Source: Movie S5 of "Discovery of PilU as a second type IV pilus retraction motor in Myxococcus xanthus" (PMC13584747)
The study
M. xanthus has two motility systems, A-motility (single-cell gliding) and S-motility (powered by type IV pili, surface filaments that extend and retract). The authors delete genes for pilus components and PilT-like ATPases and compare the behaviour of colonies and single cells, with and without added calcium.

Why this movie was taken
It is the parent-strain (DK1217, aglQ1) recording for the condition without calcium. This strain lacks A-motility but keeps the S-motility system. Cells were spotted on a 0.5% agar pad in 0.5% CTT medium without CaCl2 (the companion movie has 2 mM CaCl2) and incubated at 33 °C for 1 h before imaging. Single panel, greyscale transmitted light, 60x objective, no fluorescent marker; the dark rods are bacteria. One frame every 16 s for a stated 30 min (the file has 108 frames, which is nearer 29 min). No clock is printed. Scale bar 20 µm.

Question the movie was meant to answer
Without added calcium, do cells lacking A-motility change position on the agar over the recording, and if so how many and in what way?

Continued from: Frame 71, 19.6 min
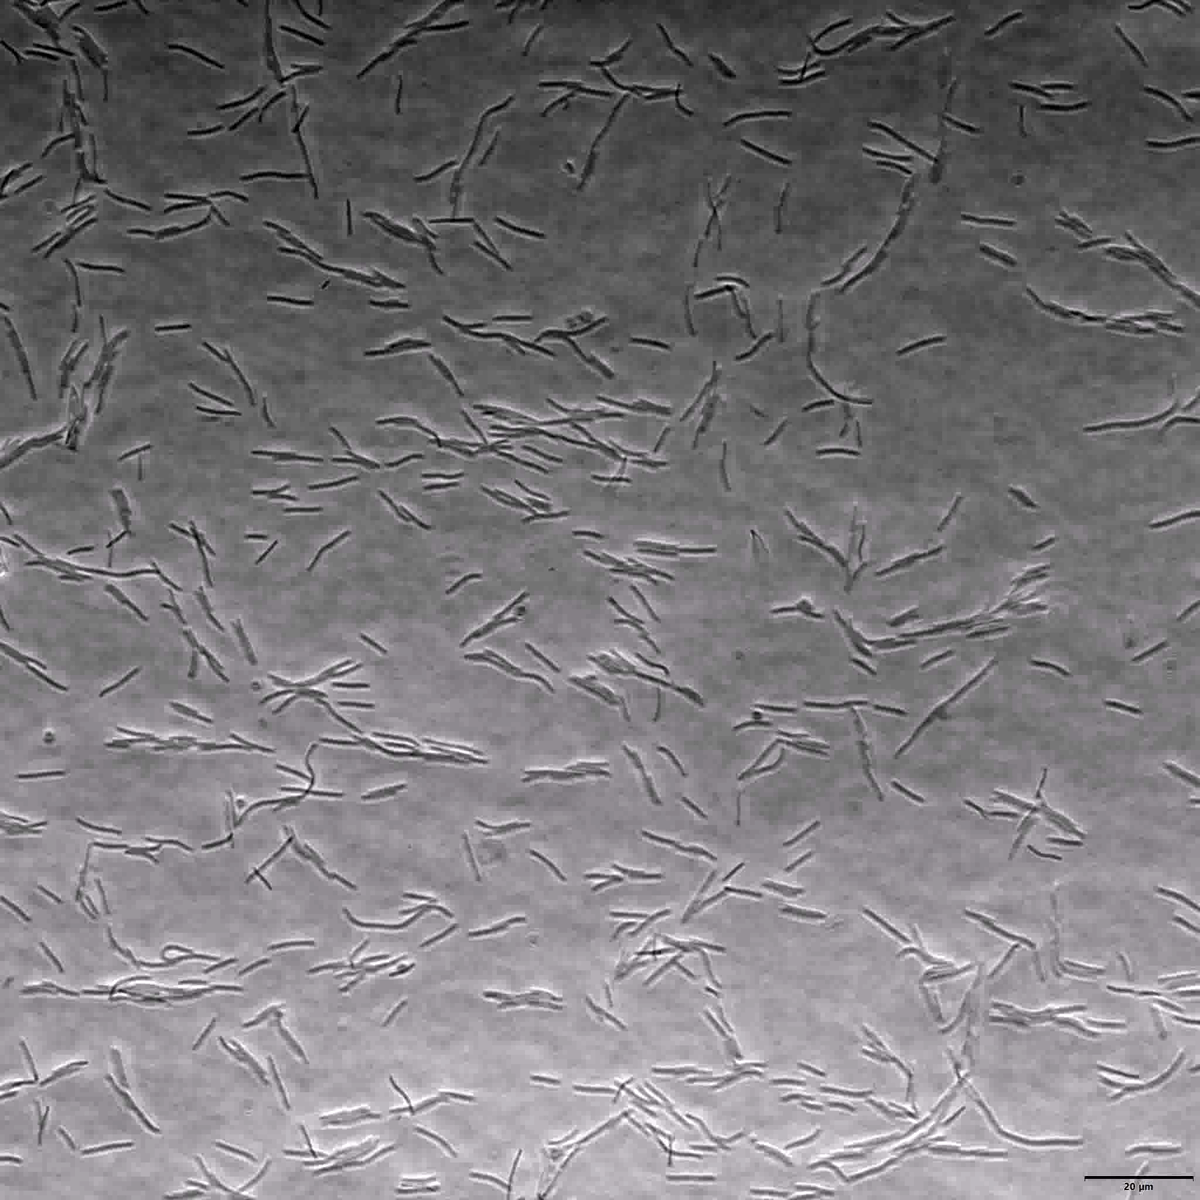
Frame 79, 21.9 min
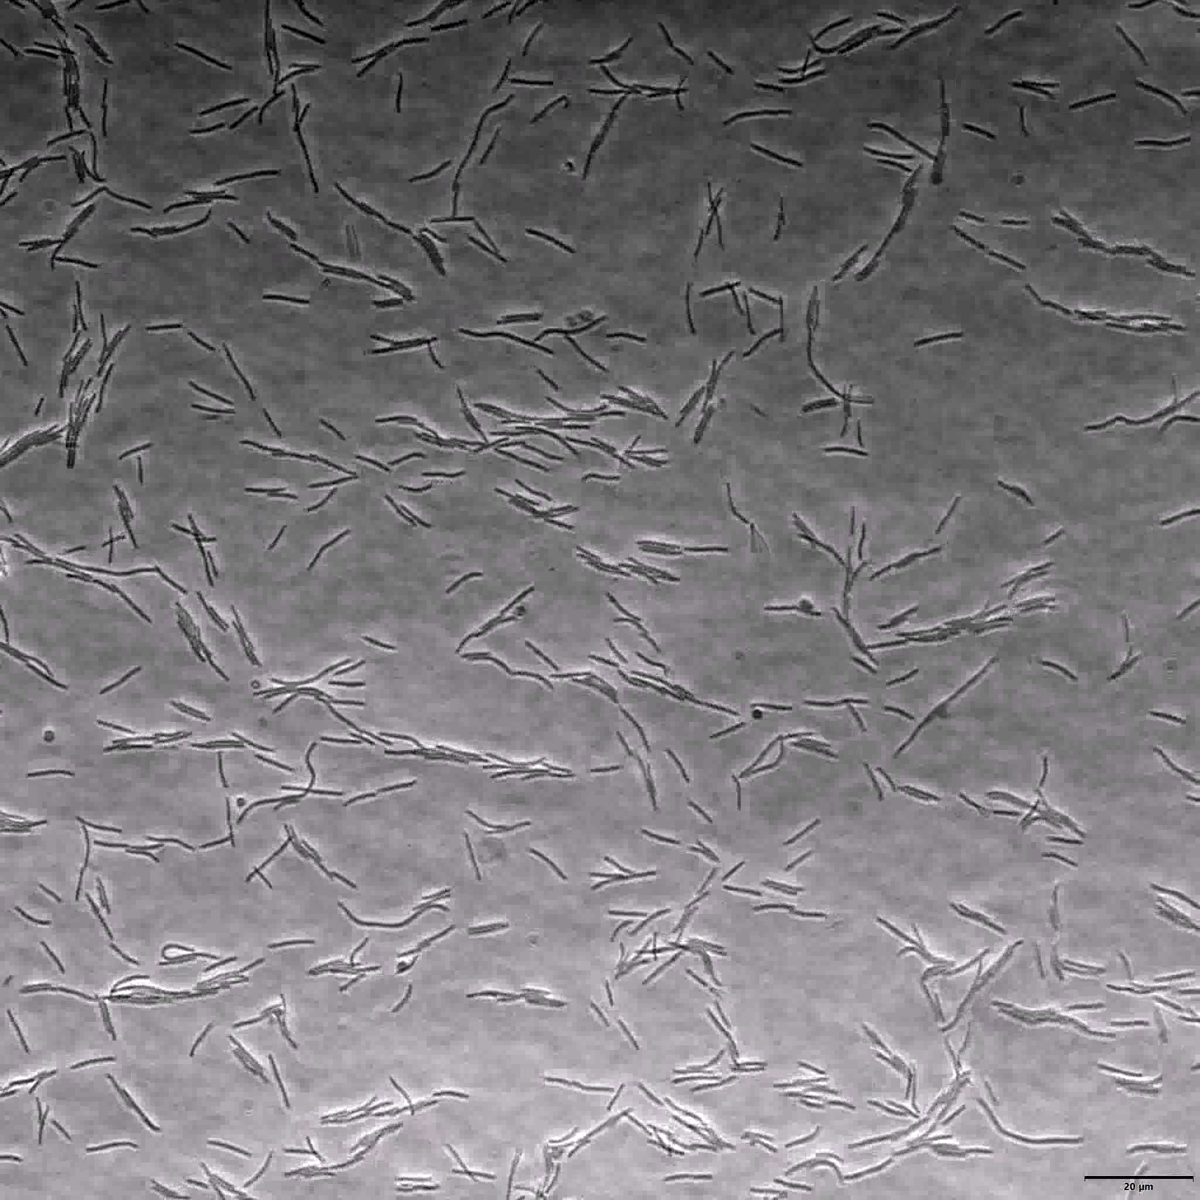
Without added calcium, S-motility probably keeps stringing cells into longer, temporary files. The raft on the left again reaches the group ahead by about 20.7 to 21 min, but this time its other end stays tied to the branched cluster. Contact at one end therefore does not require release at the other; cells can spread into a bridge, perhaps pulling on neighbours at both ends. In the centre, the hooked cluster reconnects with the adjacent raft by about 21 min, and that raft trails cells in two directions. Just above the large central raft, a file bridges to the group overhead at 21 min, then parts by 21.6 min, leaving cells on both sides. The long string right of centre opens a gap midway.

A separate cell in the upper centre ends about 6 µm further along its axis, consistent with self-propulsion, although its neighbours also rearrange. The crossed pair and looped cell remain in place, so movement is still uneven and without a common heading.

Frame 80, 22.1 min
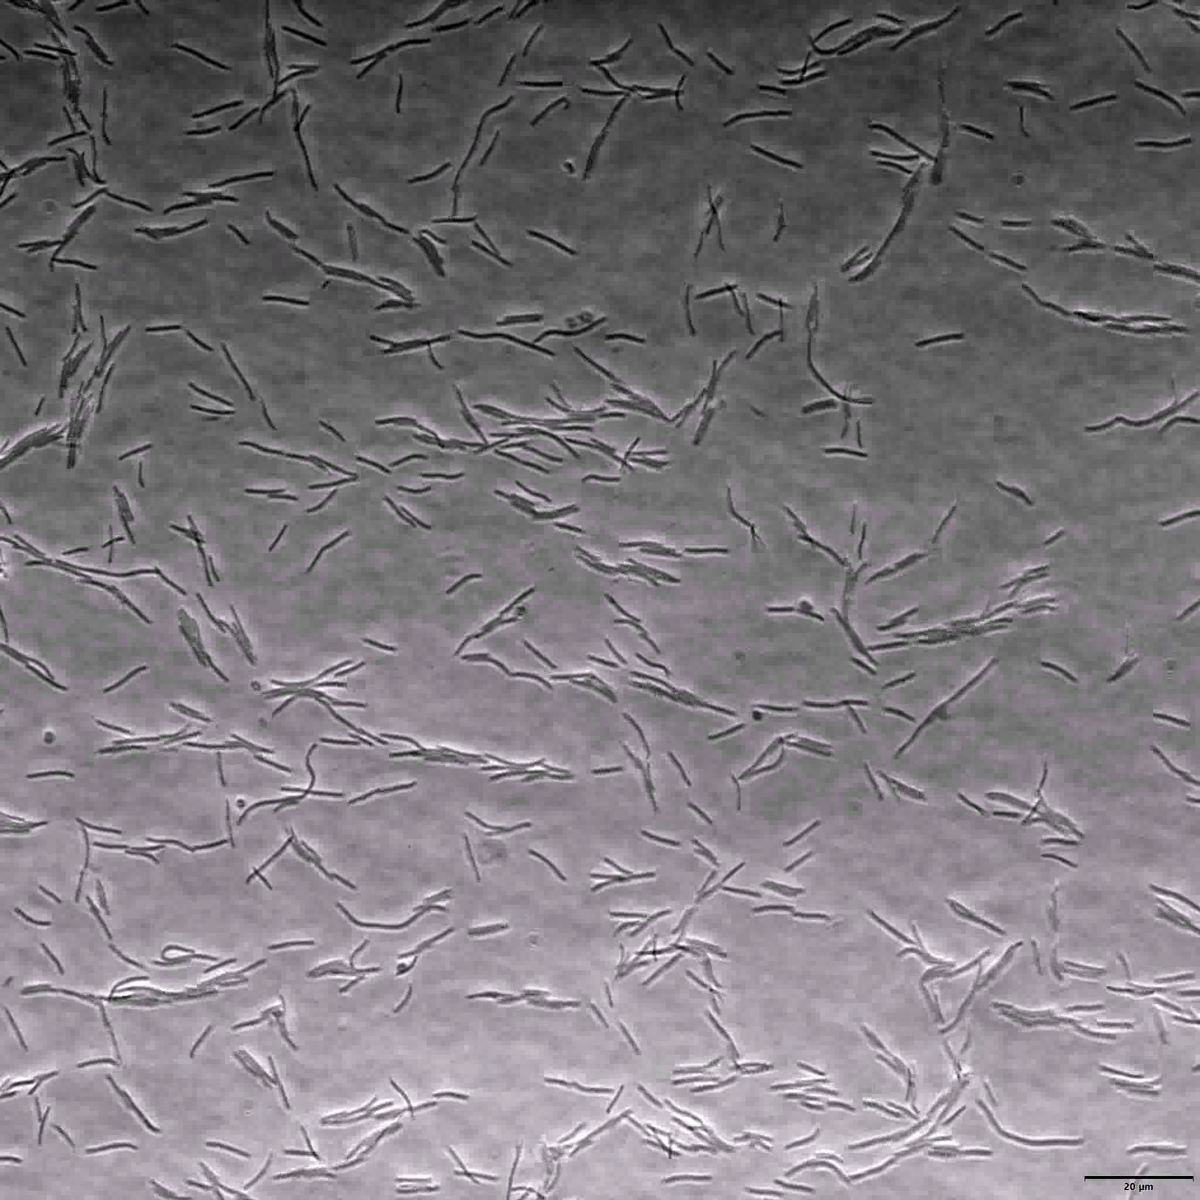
In a single step of about 17 seconds, cells break and make contacts at several sites, so S-motility is probably acting in quick pulls. In the centre, the file trailing below the raft beside the hooked cluster parts from it, opening a gap of about 2 to 3 µm. Above, long cells of the large central raft extend to touch the upright cluster beside it, while a cell at the lower end of the small raft beneath separates from its mates. The gap in the upper right string widens.

These are a minority: most separate cells shift only a fraction of a micrometre in this step, and the most active cell ends move roughly 3 to 4 µm. That is at most about 11 to 15 µm per minute, or less if the true frame interval was longer than stated, and tracking individuals within groups is uncertain. Pilus retraction measured elsewhere, near 1 µm per second, is fast enough for that. The left raft stays joined to the branched cluster, and the looped cell and crossed pair hold still, so the activity remains local.

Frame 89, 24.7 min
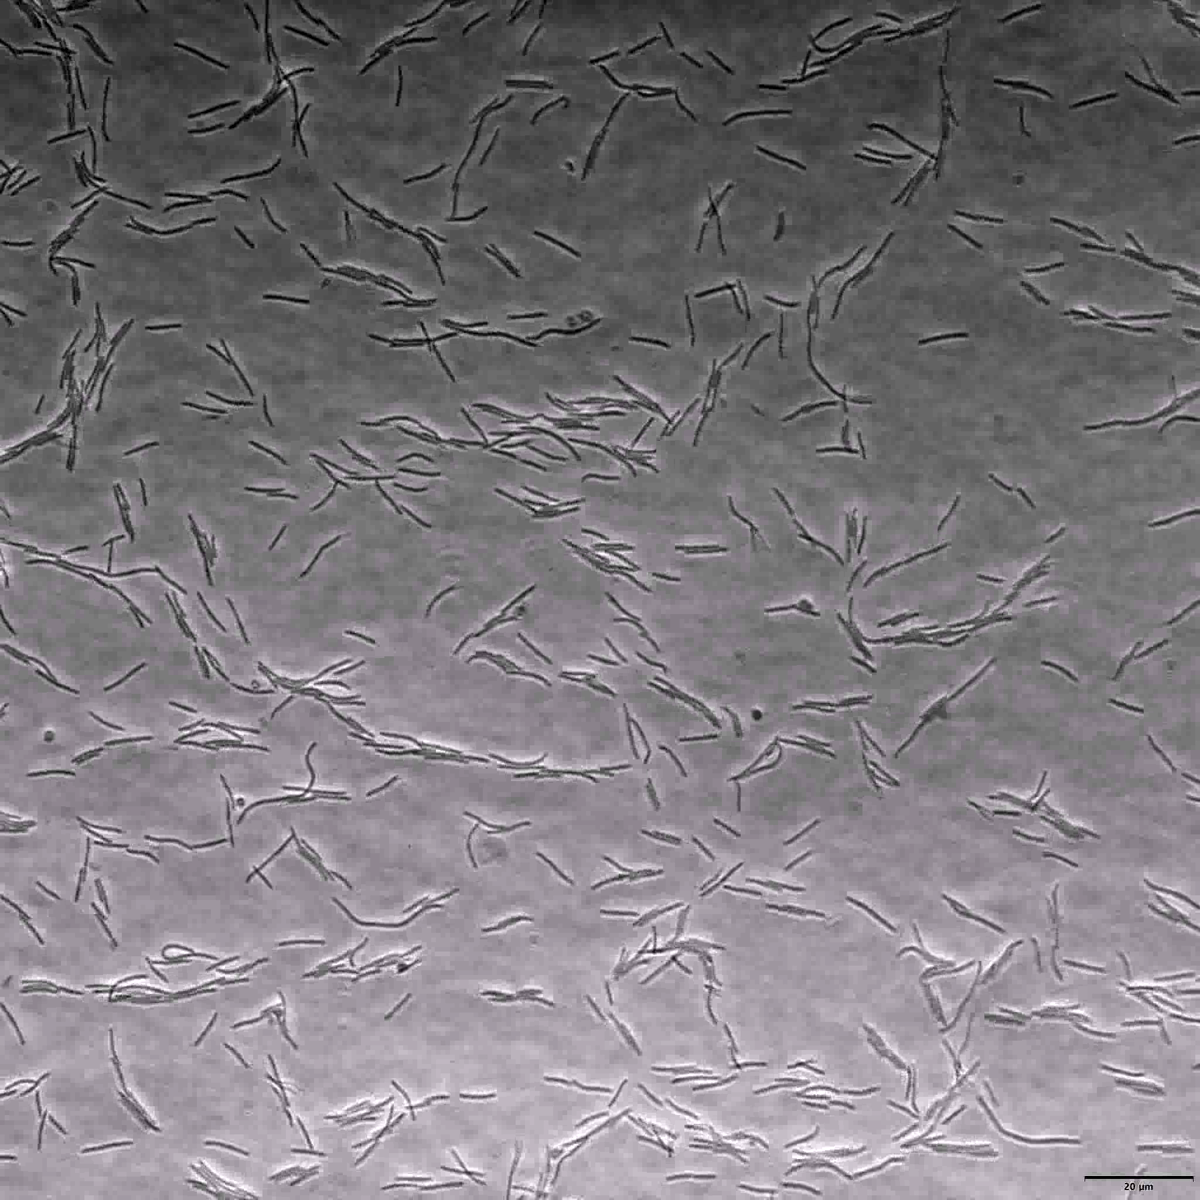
Without added calcium, S-motility probably keeps exchanging cells between groups, now with clear transfers. In the upper right, a bundle attached below the upright file stretches down to the curved chain beneath it by about 23.6 min, then parts from its old partners, so by 24.7 min it has joined a new group. On the left, cells of the raft slide out into a thinner file, its far end advancing about 11 µm to touch the cells ahead. Its other end stays tied to the branched cluster, which the diagonal string on the far side has rejoined by about 23.6 min.

One cell appears to leave the large central raft, travel roughly 12 µm along its axis in about 1.5 min, and cross the string above. It leaves one group and passes over another, as pilus pulling on neighbours or their exopolysaccharide could produce. The raft beside the hooked cluster loses its link. The crossed pair and bracket-shaped group stay put, so movement remains uneven.

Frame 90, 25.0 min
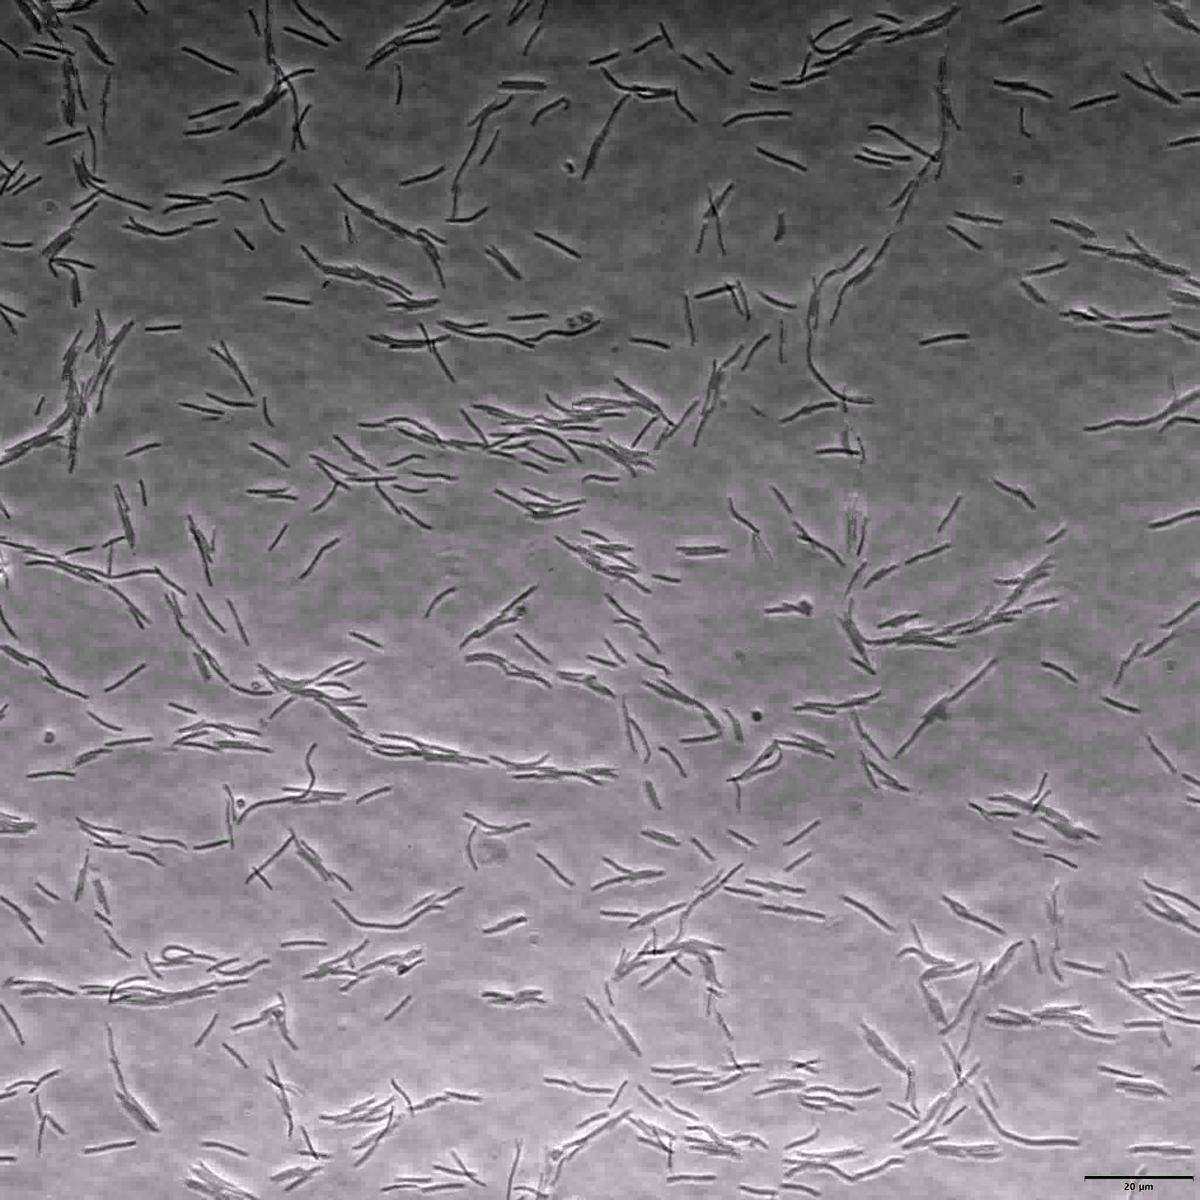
Over these roughly 16 seconds without added calcium, cells mostly join groups rather than leave them, and S-motility probably drives these short pulls. In the upper right, one of the cells hanging below the upright file slides down until only about 1 µm separates it from the file leading to the curved chain, so the gap seen at 24.7 min has nearly closed. Below the centre, a diagonal pair becomes continuous with the cluster beneath it. Near the centre, cells at the tip of a diagonal bundle bend sharply to meet a neighbour lying crosswise, as flexible rods would if pulled toward a neighbour or its exopolysaccharide, although pushing from behind could also bend them.

Not every contact holds. The leading end of the long left file draws back about 2 to 3 µm from the cells it had just reached, while its other end stays tied to the branched cluster. A reversal or pull from its own neighbours could explain this. The crossed pair and bracket-shaped group remain in place.

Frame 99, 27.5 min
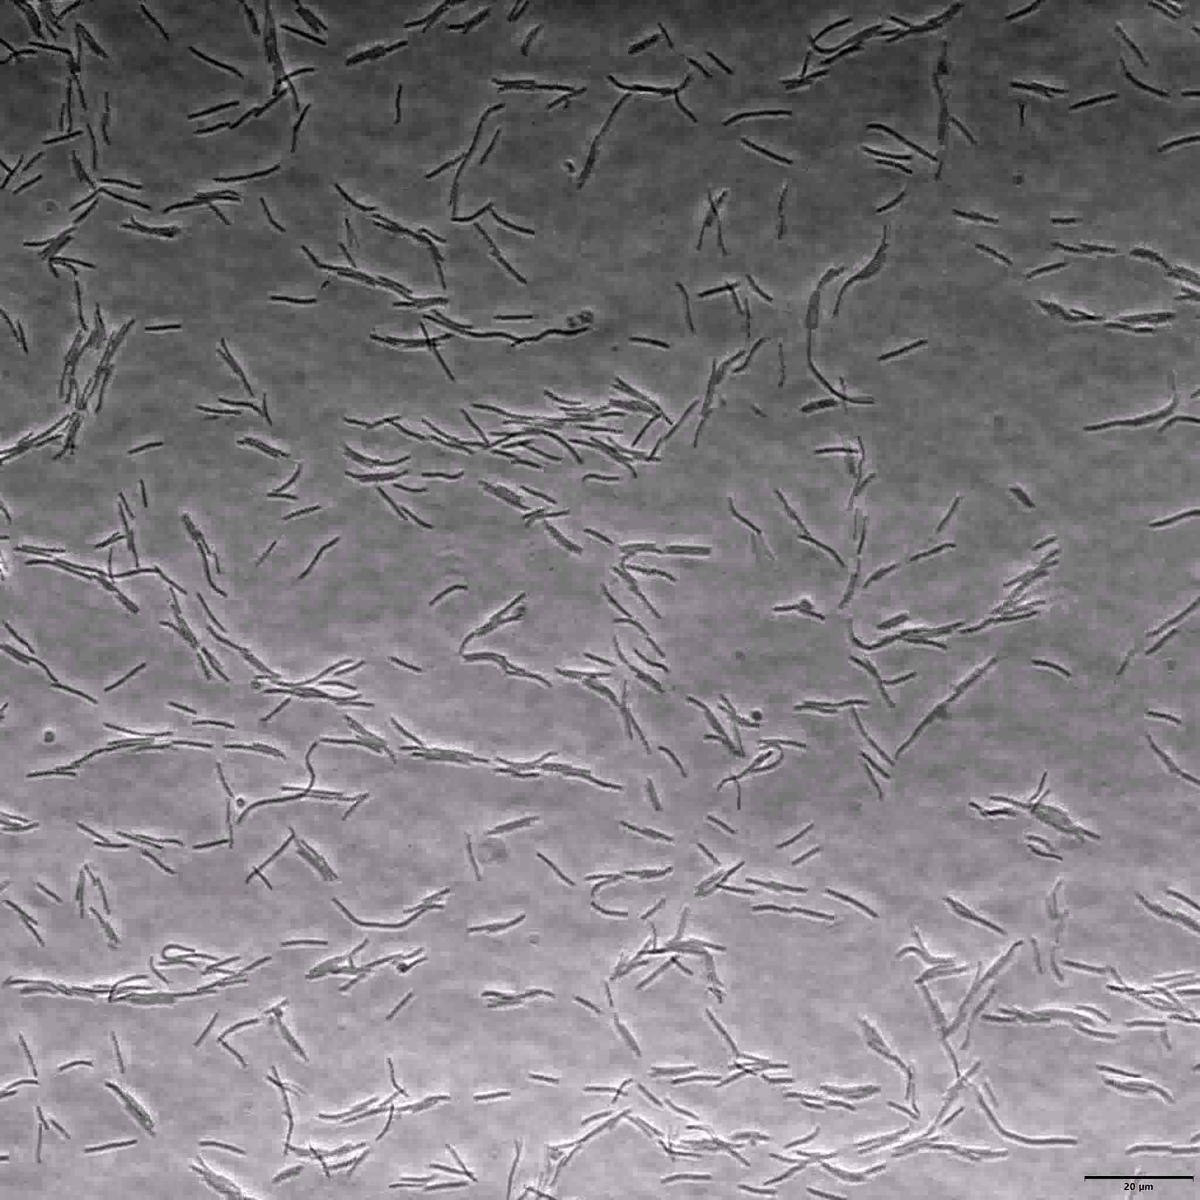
Without added calcium, S-motility probably keeps cells trading one contact for another. On the left, the long file thins where it meets the branched cluster from about 26.1 min and is clear of it by 27.5 min, ending a link that had lasted several minutes. Its trailing cells have already reached the nearby S-shaped cell by about 26.6 min, so the file swaps one anchor for another. Members of the small raft beneath the cluster slide out to form a nearly continuous file with the cells beside them. In the upper right, the bridge between the upright file and curved chain completes by about 25.2 min, then parts again by 25.8 min.

In the centre, a side-by-side pair becomes linked with a neighbouring raft by about 26.6 min. The compact raft above stays bunched until about 26.4 min, then quickly strings out toward that group, as a burst of pilus pulling could produce, though dragging by neighbours is possible. A lone cell right of the curved chain appears about 8 µm further along its axis, and the lone short cell above the branched cluster runs out again by about 9 µm, supporting self-propulsion without contact. The crossed pair and looped cell still hold position.

